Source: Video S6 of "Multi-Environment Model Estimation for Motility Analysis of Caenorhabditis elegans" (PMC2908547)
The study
The authors present image-analysis software (MEME) that learns intensity models of a nematode and its background from a single hand-marked image, then uses them to segment the worm and extract its centre line (skeleton) in the rest of the sequence. They test it on films of C. elegans in several environments: crawling, swimming in drops and channels, gelatin solutions and microfluidic substrates.

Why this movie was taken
It is the gelatin-solution test case. The footage is not the authors' own; it comes from Berri et al. (2009), file berrigel2.0perc.mov (the name suggests 2.0% gelatin, not stated outright). One C. elegans is filmed in greyscale, without fluorescence. The strain is not stated for this clip; the paper's example worms are wild-type (N2), about 1 mm long. Three panels show the same moment: left, raw image; middle, binary segmentation by MEME (white = worm, black = background); right, skeleton (red) over the raw image. Head and tail are not labelled. No frame interval or scale is given.

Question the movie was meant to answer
How does the worm move and change posture in this medium, and how closely do the computed outline and skeleton follow its body?

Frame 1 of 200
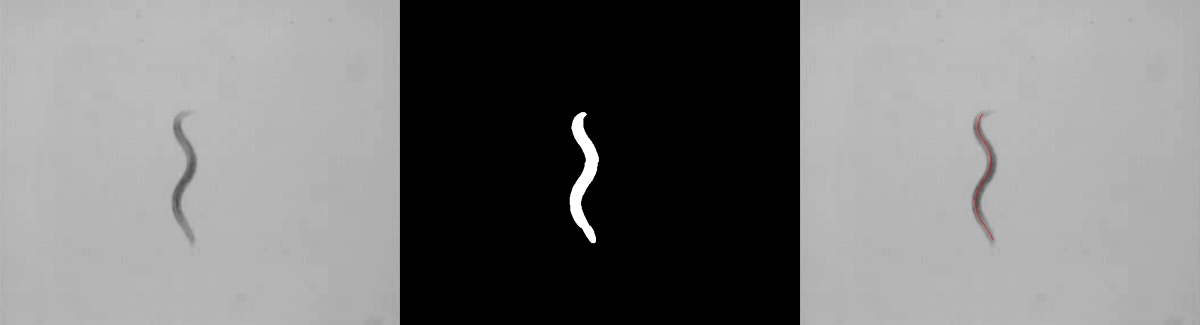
A single C. elegans is holding a sinusoidal posture in what is probably about 2% gelatin, a medium that resists sideways motion more than water does. Its body is a pressurised, flexible tube in a cuticle, bent by dorsal and ventral bands of body-wall muscle. In this species, cholinergic motor neurons contract one side while GABAergic neurons relax the opposite side, and stretch feedback helps pass each bend along the body. Worms normally lie on their side, so these dorsoventral bends appear in the image plane. Bends travelling tailward push against the medium and drive the worm forward; reversed waves drive it backward. Earlier work found that as resistance rises, the undulation shifts smoothly from fast, long-wavelength swimming to slow, short-wavelength crawling, and this film samples that range.

Here the worm carries three alternating bends, with same-side bends roughly 0.6 of a body length apart, a crawl-like wavelength. Muscle on the inner side of each bend is presumably shortened. One tapered end hooks sharply while the other is nearly straight, but neither can yet be called head, nor can direction be judged. The skeleton follows the midbody well; the mask blunts the thin, pale hooked tip and steps near the opposite end.

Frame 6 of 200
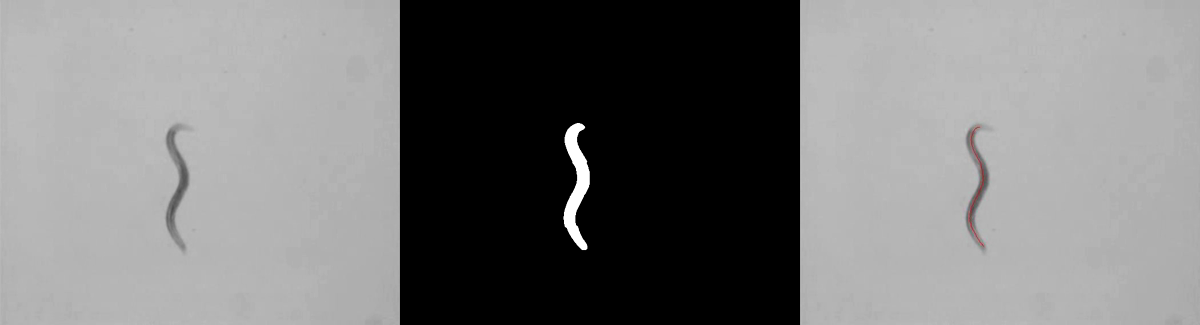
The worm is passing its bends along the body from the hooked end toward the straighter end. Each bend moves back along the body by about 0.05 of its length, so the straight stretch beyond the last bend shortens. Meanwhile the hook rounds into a deeper curve, its tip turning from oblique to square across the body, as expected if muscle at that end is contracting further on the inner side.

The whole worm also drifts toward the straight end by nearly a tenth of its length, but specks in the medium shift just as far, so the stage or gel moved. Relative to those specks, the bends stay put to within about 0.01 while the body slides through them and the straight end advances by about 0.04, hooked end leading. This fits crawl-like, low-slip propulsion, with the gel resisting sideways motion. The hooked end is therefore probably the head, though a reversal led by the tail is not excluded.

The skeleton follows the travelling bends, but the mask still cuts off the pale hooked tip.

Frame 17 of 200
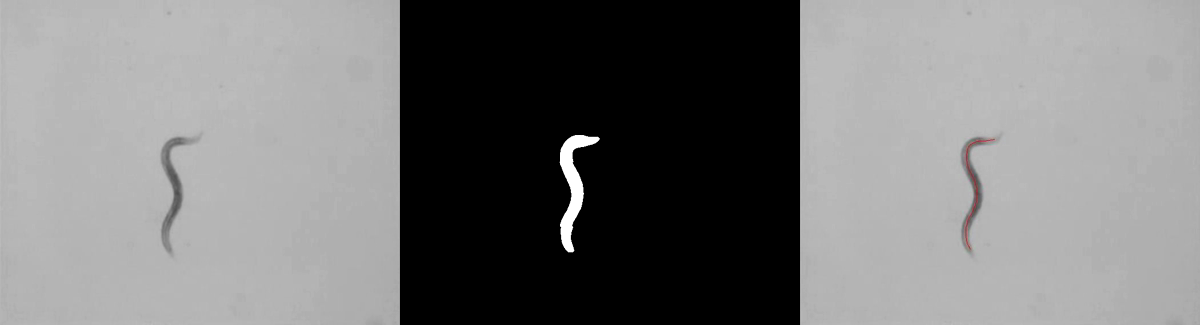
The worm keeps passing its bends from the presumed head toward the other end. Each bend moves back along the body by about a tenth of its length, the stretch ahead of the first bend lengthens, and the last bend keeps its curvature as it nears the trailing tip. Wavelength changes little, as expected if muscle contraction is handed from segment to segment rather than the body flexing as a whole.

The leading end has extended from a hook into a limb nearly perpendicular to the midbody. Its extreme tip now turns the opposite way, probably because the opposite muscle band is starting the next half-wave. The pale leading stretch could be the pharynx region, but its fine taper would also suit a tail, so a reversal remains possible. The gel specks shift tailward in the image by about 0.09 of a body length. Relative to them the bends slip by no more than about 0.02 while the body advances by nearly a tenth, so the low-slip reading holds.

The mask and skeleton now recover more of the leading limb, but still miss its upturned tip and blunt the trailing one.

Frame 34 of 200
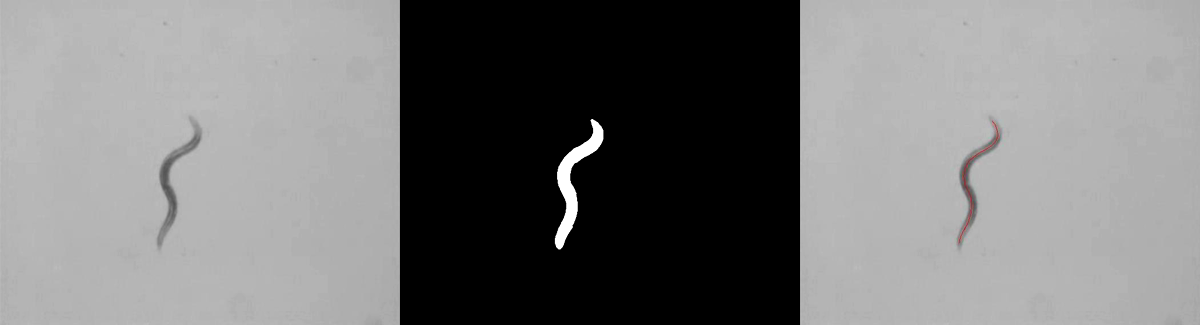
The worm has added a new half-wave at its leading end while an old one runs out at the trailing end. The slight upturn at the leading tip grows steadily into a full bend opposite to the one behind it, supporting the earlier guess that the opposite muscle band was starting to contract. The two older bends keep moving back along the body, the first by nearly 0.2 of a body length, and the last bend unrolls into a nearly straight trailing end.

The posture is now roughly the mirror image of frame 1, so about half an undulation cycle has probably passed. The gel specks drift tailward until about frame 26 and then hold still. Relative to them, the body advances by a little over a tenth of its length. The middle bend slips by only about 0.01, but the first slips backward by about 0.06 while losing roughly a third of its curvature. The gel therefore seems to yield, or the body to unbend, mainly at this sharp front bend, with low slip farther back.

The leading end is still probably the head. The mask now follows its curl better and loses the step near the trailing end, but clips both pale tips.

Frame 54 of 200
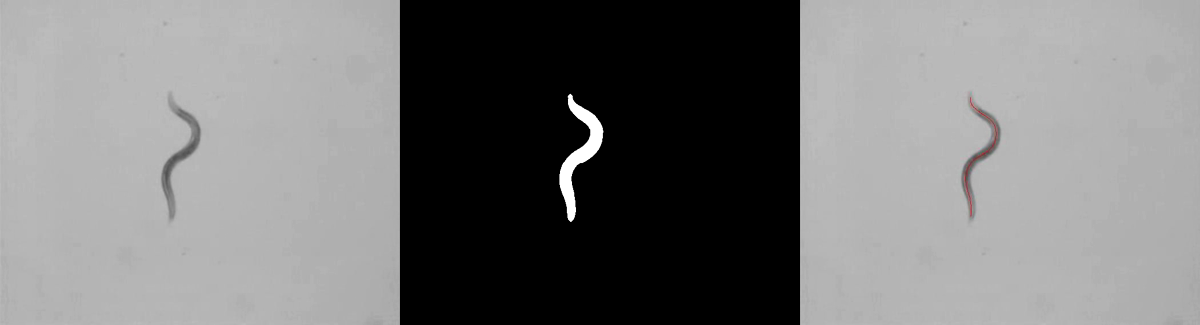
The worm is threading its body forward through bends that now stay almost fixed in the gel. With the specks around it holding still, the first and second bends barely shift while both tips advance by very roughly 0.15 to 0.2 of a body length. The trailing end slides along the path the body ahead of it occupied, and the old third bend nearly runs out there. This low-slip movement strengthens the crawl-like reading: the gel probably resists sideways push enough that tailward waves become forward thrust. The slip noted at frame 34 was mostly confined to the sharp front bend.

At the presumed head, the bend first deepens until the tip lies nearly across the body around frames 40 to 46. The tip then kinks the opposite way by about frames 47 to 49 and swings forward. The opposite muscle band has probably taken over. The previous switch, near frame 16, was on the other side, so this half-cycle lasted about 33 frames.

The mask and skeleton follow this switch but still shorten the pale tips.

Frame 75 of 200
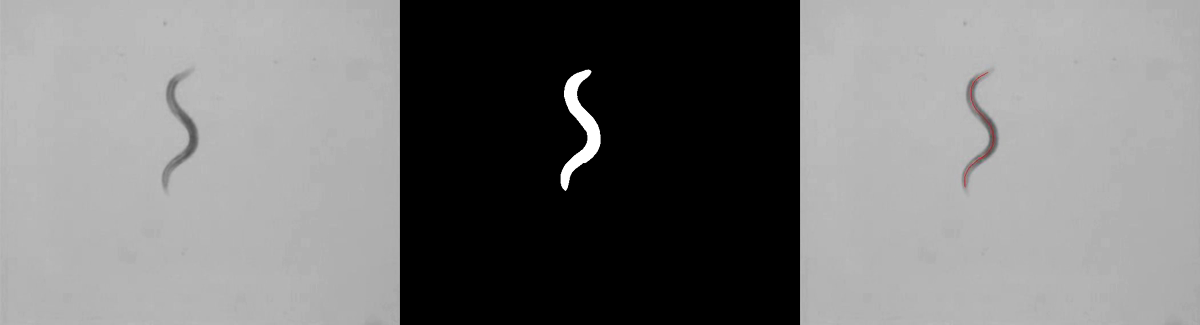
The worm keeps gliding forward along one sinusoidal track, growing a new half-wave at its leading end while an old one runs out behind. The middle and rear bends stay almost fixed in the still gel, and the trailing tip advances steadily by very roughly 0.15 to 0.2 of a body length until it enters the rear bend. This second stretch of low slip suggests that it is the worm's usual gait here.

The small turn that began at the leading tip grows until the tip points obliquely, about 45 to 50 degrees off the line of travel, less far than the swing before it. The muscle on the inner side has probably stayed active throughout, with no clear switch back yet about 26 frames after the last one.

The skeleton follows the bends but shortens both pale tips. A small step in the mask edge behind the middle bend stays put as the body slides past, so it is probably a segmentation artefact, not anatomy.

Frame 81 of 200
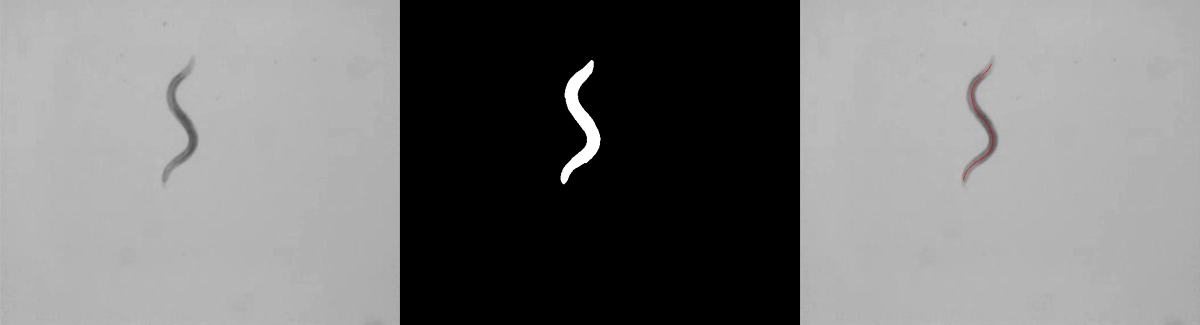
The worm is reversing its bending at the presumed head while the rest of the body keeps sliding along the same track. The leading end, which pointed obliquely across the direction of travel, swings forward steadily. By about frames 78 to 80 its extreme tip begins to turn the opposite way, so the previously active muscle band has probably relaxed there and its antagonist taken over.

The first and middle bends barely shift in the gel, while the leading tip advances by roughly 0.08 and the trailing tip by roughly 0.05 of a body length. The last bend flattens as the trailing end slides through it. Thrust is therefore still low-slip, and only the leading end is steering a new path.

This switch comes about 30 frames after the one near frame 49. With the earlier gap of about 33, half-cycles so far average a little over 31 frames.

The mask and skeleton follow the swing but still shorten both pale tips.

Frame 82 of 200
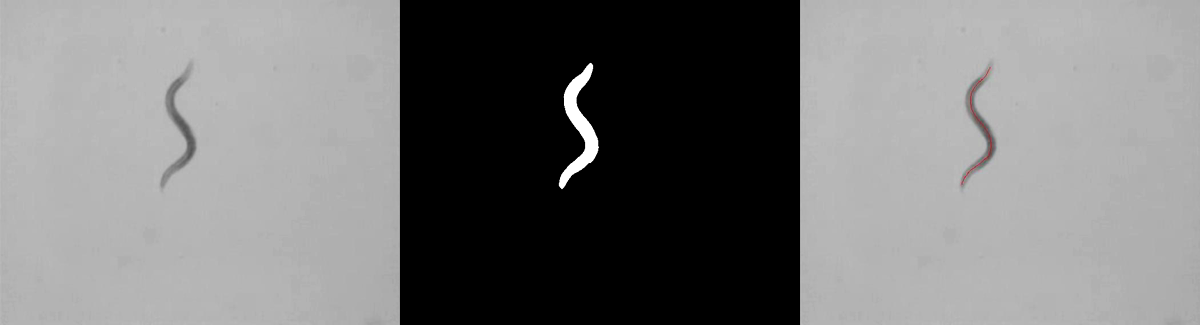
The worm barely changes posture in this single frame, and most of its apparent displacement is not locomotion. The specks in the gel and the worm's bends shift together tailward by about 0.04 of a body length, so the stage, gel or camera moved, as at frame 6. Relative to the specks, the bends stay almost fixed, while both tips advance by only about 0.01 of a body length. That fits the slow threading seen over the last few frames, although it is near the measuring limit.

The presumed head's tip keeps its slight new turn, perhaps a little more marked. The antagonist muscle band is probably still active, but one frame cannot show this firmly.

The step in the mask edge keeps nearly the same level in the image while both gel and body shift past it, strengthening the reading that it is a segmentation artefact. The skeleton shifts with the worm but still shortens its pale tips.

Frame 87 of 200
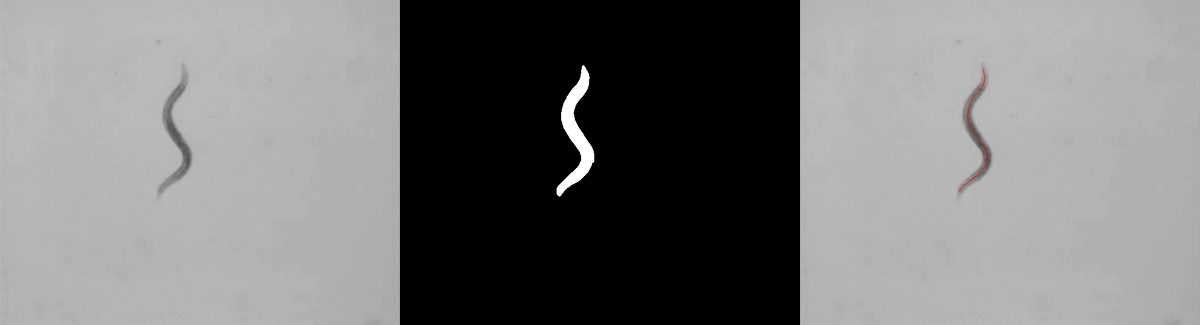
The worm is building the new half-wave at its presumed head while the rest of the body keeps threading along its track. The leading tip's slight turn grows frame by frame into a clear curve opposite to the bend behind it. This confirms that the switch near frame 79 was sustained, probably because the newly active muscle band is still contracting and recruiting muscle slightly farther back.

The gel continues to shift tailward in the image, by roughly 0.08 of a body length. The first and second bends shift by almost the same amount, so they stay nearly fixed in the gel. Relative to the specks, the leading tip advances by roughly 0.07 and the trailing tip by about 0.03 of a body length. The trailing hook straightens as that end moves into the path ahead, so the oldest half-wave is running out.

The mask and skeleton capture the new head curve, though they still shorten the pale tips.

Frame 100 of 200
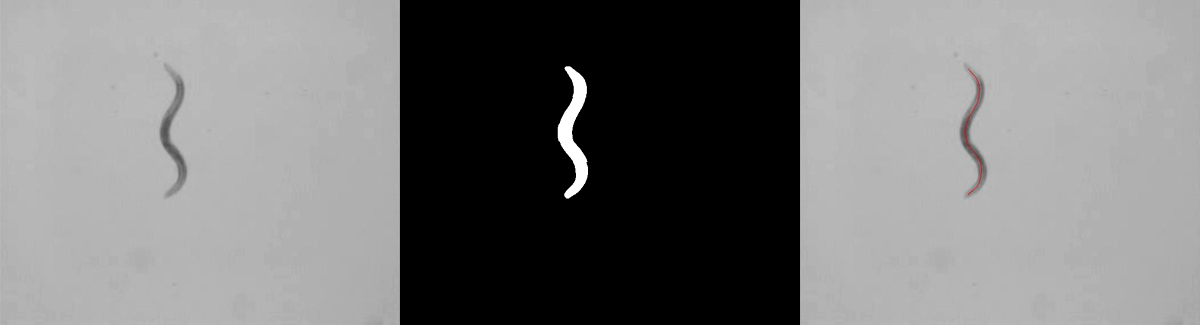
The worm has turned the small curve at its presumed head into a complete half-wave, and the body is starting to follow it. The tip bends steadily farther toward the same side until it points obliquely across the line of travel, with no clear switch back. The muscle band on the inner side has therefore probably stayed active since about frame 79.

The gel specks shift tailward in the image by about 0.09 of a body length. The crest of the new bend shifts by the same amount and the two older bends by about 0.02 to 0.04 more, so slip remains small. Relative to the specks, both tips advance by roughly 0.09 of a body length. The new curve thus already seems to be held by the gel, probably helping to convert bending into thrust. Meanwhile the trailing end shortens beyond the last bend as the oldest half-wave runs out.

The mask and skeleton capture the new bend but still shorten the pale tips.

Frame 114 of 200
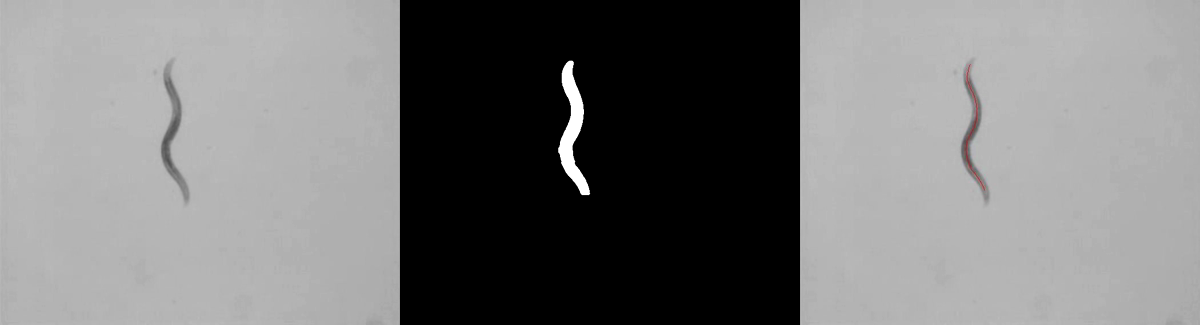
The worm has begun another half-wave at its presumed head while the oldest one runs out at the tail. The leading tip stops pointing obliquely, swings forward, and by about frames 104 to 107 turns toward the opposite side, deepening into a clear curve by frame 114. The muscle band active since about frame 79 has therefore probably relaxed at the tip as its antagonist took over. This gap of roughly 27 frames brings the average half-cycle to about 30 frames.

The gel specks stay nearly still, then shift tailward in the image after about frame 109. The middle bend shifts by about as much and the first by slightly more, while both tips advance relative to the specks, the leading one by roughly 0.15 of a body length. Thrust therefore remains low-slip. The trailing hook unrolls as the tail follows the body into the rear of the track.

The mask and skeleton capture the new head curve, but still cut off both pale tips, the trailing one squarely.

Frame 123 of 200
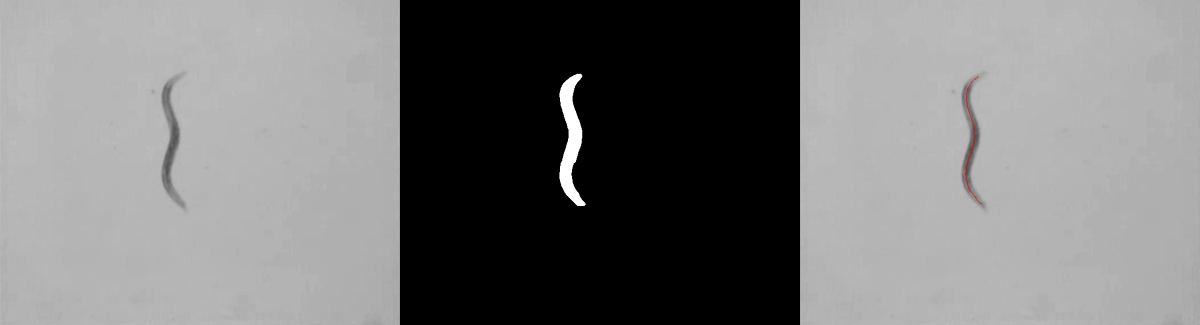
The worm deepens the half-wave at its presumed head while its body threads through the older bends and its tail leaves the oldest one. The leading tip turns steadily toward the same side until it points obliquely across the line of travel, with no switch back. The muscle band that took over near frames 105 to 109 has therefore probably stayed active.

The specks shift tailward in the image by roughly 0.12 of a body length, again probably stage or gel movement. The middle and rear bends shift slightly farther, suggesting a small backward slip of about 0.03. Relative to the specks, the tail advances by nearly 0.1 of a body length. The leading tip gains much less because its movement is going largely sideways into the new bend. The trailing stretch loses its last counter-curve and straightens. Same-side bends remain just over half a body length apart, still crawl-like.

The mask and skeleton capture the deepening curve but shorten both pale tips; the mask-edge step again stays put as the body moves past.

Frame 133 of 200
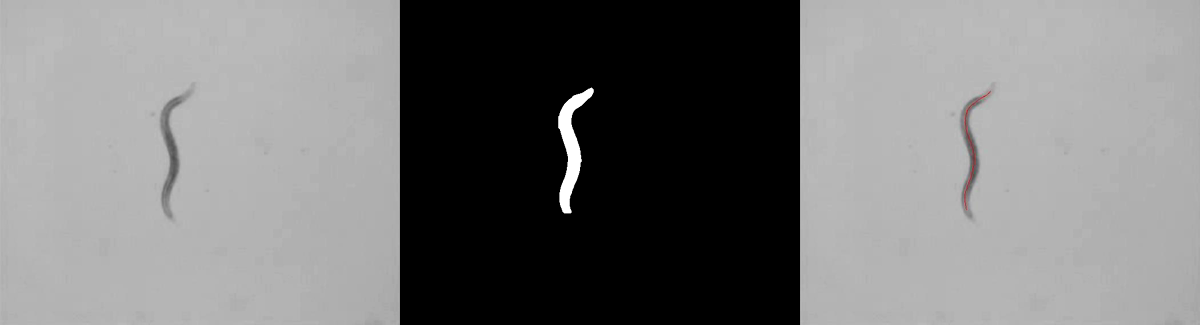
The worm switches bending side again at its presumed head while its body threads along the same track. At first the tip reaches farther across the line of travel. Around frames 129 to 131 it starts to turn forward, and by frame 133 it has a small but clear opposite curve. The muscle band active since about frame 105 has therefore probably relaxed at the tip as its antagonist took over. This gap is again about 27 frames, so the five switches now average about 29 frames per half-cycle.

The specks shift tailward in the image by roughly 0.14 of a body length, and the bends shift slightly farther, leaving a backward slip of only about 0.02 to 0.04. Relative to the specks, both ends advance by roughly 0.1. The tail swings into the rear bend, shortening the stretch beyond it, so that oldest half-wave is running out.

The mask and skeleton capture the new head turn, but the pale tips remain shortened and the tail is still cut squarely.

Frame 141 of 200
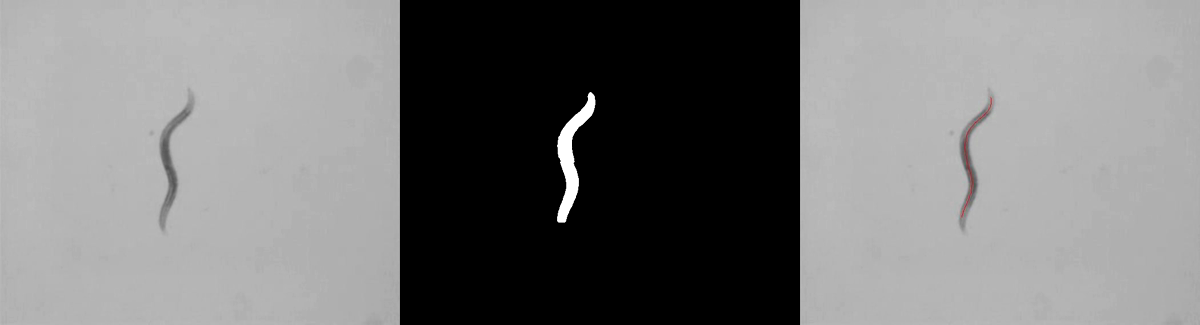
The worm is enlarging the half-wave it began at its presumed head, and its tail starts to slide out of the oldest one. The leading tip turns steadily farther toward the same side, from pointing obliquely outward to pointing along the line of travel and slightly past it, with no switch back. This confirms that the change near frames 129 to 131 was sustained, probably because the newly active muscle band is still contracting and the bend is spreading back into neighbouring muscle.

The specks shift tailward in the image by roughly 0.14 of a body length. The middle bend shifts with them and the first by about 0.02 more, so slip stays small. Relative to the specks, the head advances by about 0.1 and the tail by about 0.06. The tail's hook swings into line with the travel direction but keeps about three quarters of its curvature, so the oldest half-wave has not yet left the body.

The mask and skeleton follow the new head curve, but both pale tips remain shortened. The tail is cut squarely, which makes its remaining curve look straight.

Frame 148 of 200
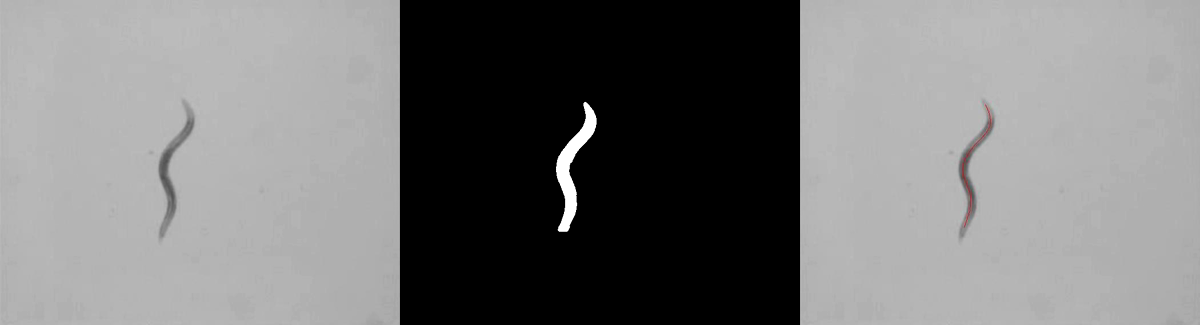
The worm is completing the half-wave it began at its presumed head near frames 129 to 131, and the body behind is being drawn into it. The leading tip turns steadily farther toward the same side until it points obliquely across the line of travel. It shows no switch back, so the muscle band on the inner side has probably stayed active there for about 17 frames.

The specks shift tailward in the image by roughly 0.12 of a body length. The crest of the new head bend and the middle bend shift by nearly the same amount, so the new bend already appears to be held by the gel. The broad crest between them shifts by 0.03 to 0.04 more, a little slip or reshaping. Relative to the specks, both ends advance by roughly 0.05 to 0.07. The tail loses almost all of its last counter-curve and trails nearly straight, so this oldest half-wave is leaving the body.

The mask and skeleton follow the head curve, but the pale tips stay shortened, and the mask narrows briefly to a bead at the head tip near frame 145.

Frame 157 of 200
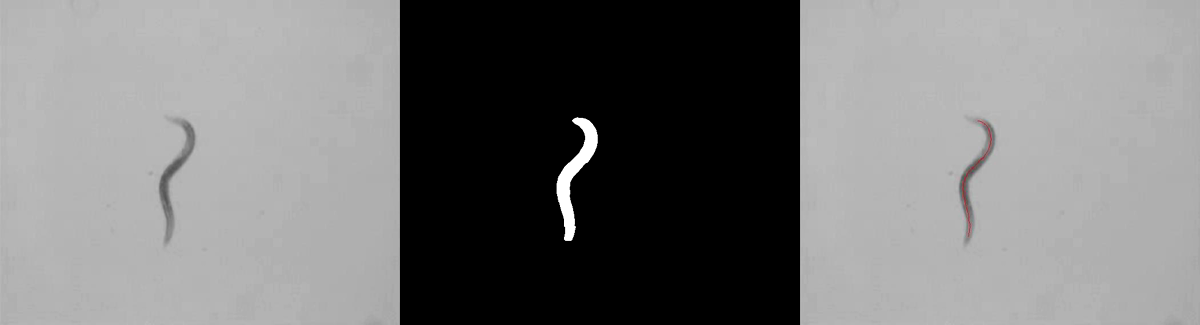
The worm is deepening the half-wave at its presumed head while its tail follows through the rear bend. The leading tip swings farther toward the same side until it lies almost square across the line of travel. It shows no clear switch back, so the inner-side muscle band has probably stayed active there for about 26 frames. That already equals the last two gaps of about 27 frames, so this half-cycle will be no shorter than they were.

The specks shift tailward in the image by roughly 0.14 of a body length, and the bends by the same or slightly less, so slip is again too small to measure. Relative to the specks, the tail advances by about 0.1, while the head moves a similar distance, mostly sideways into its new bend. As the tail slides through the rear bend, that bend reaches the tail and hooks it slightly toward the side opposite its previous curve.

The mask and skeleton follow the hooked head but shorten both pale tips; the mask-edge step still stays put as the body moves past.

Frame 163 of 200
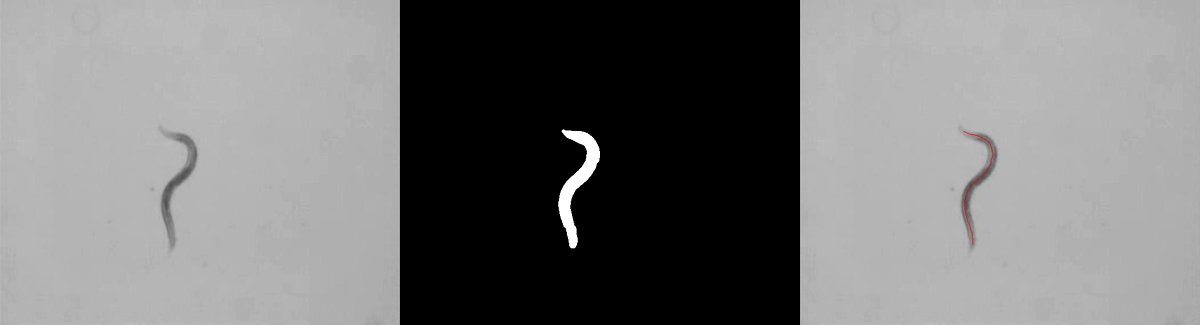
The worm switches bending side again at its presumed head while its body slides along the existing track. The leading tip stops swinging across the line of travel, starts to tilt forward, and by about frames 161 to 163 has a small opposite curve. The muscle band active there since about frame 131 has therefore probably relaxed at the tip as its antagonist took over. This gap is about 32 frames, so half-cycles now average about 29 frames, with a range of roughly 26 to 33.

The specks shift tailward in the image by about 0.1 of a body length and the bends by nearly the same, so slip remains too small to measure. Relative to the specks, the tail advances by about 0.07 and the head by about 0.05. The slight tail hook seen at frame 157 moves out toward the extreme tip as the tail slides along the track, so that half-wave is running out but is not quite gone.

The mask catches only a nub of the upturned head tip, and its edge step again stays put.

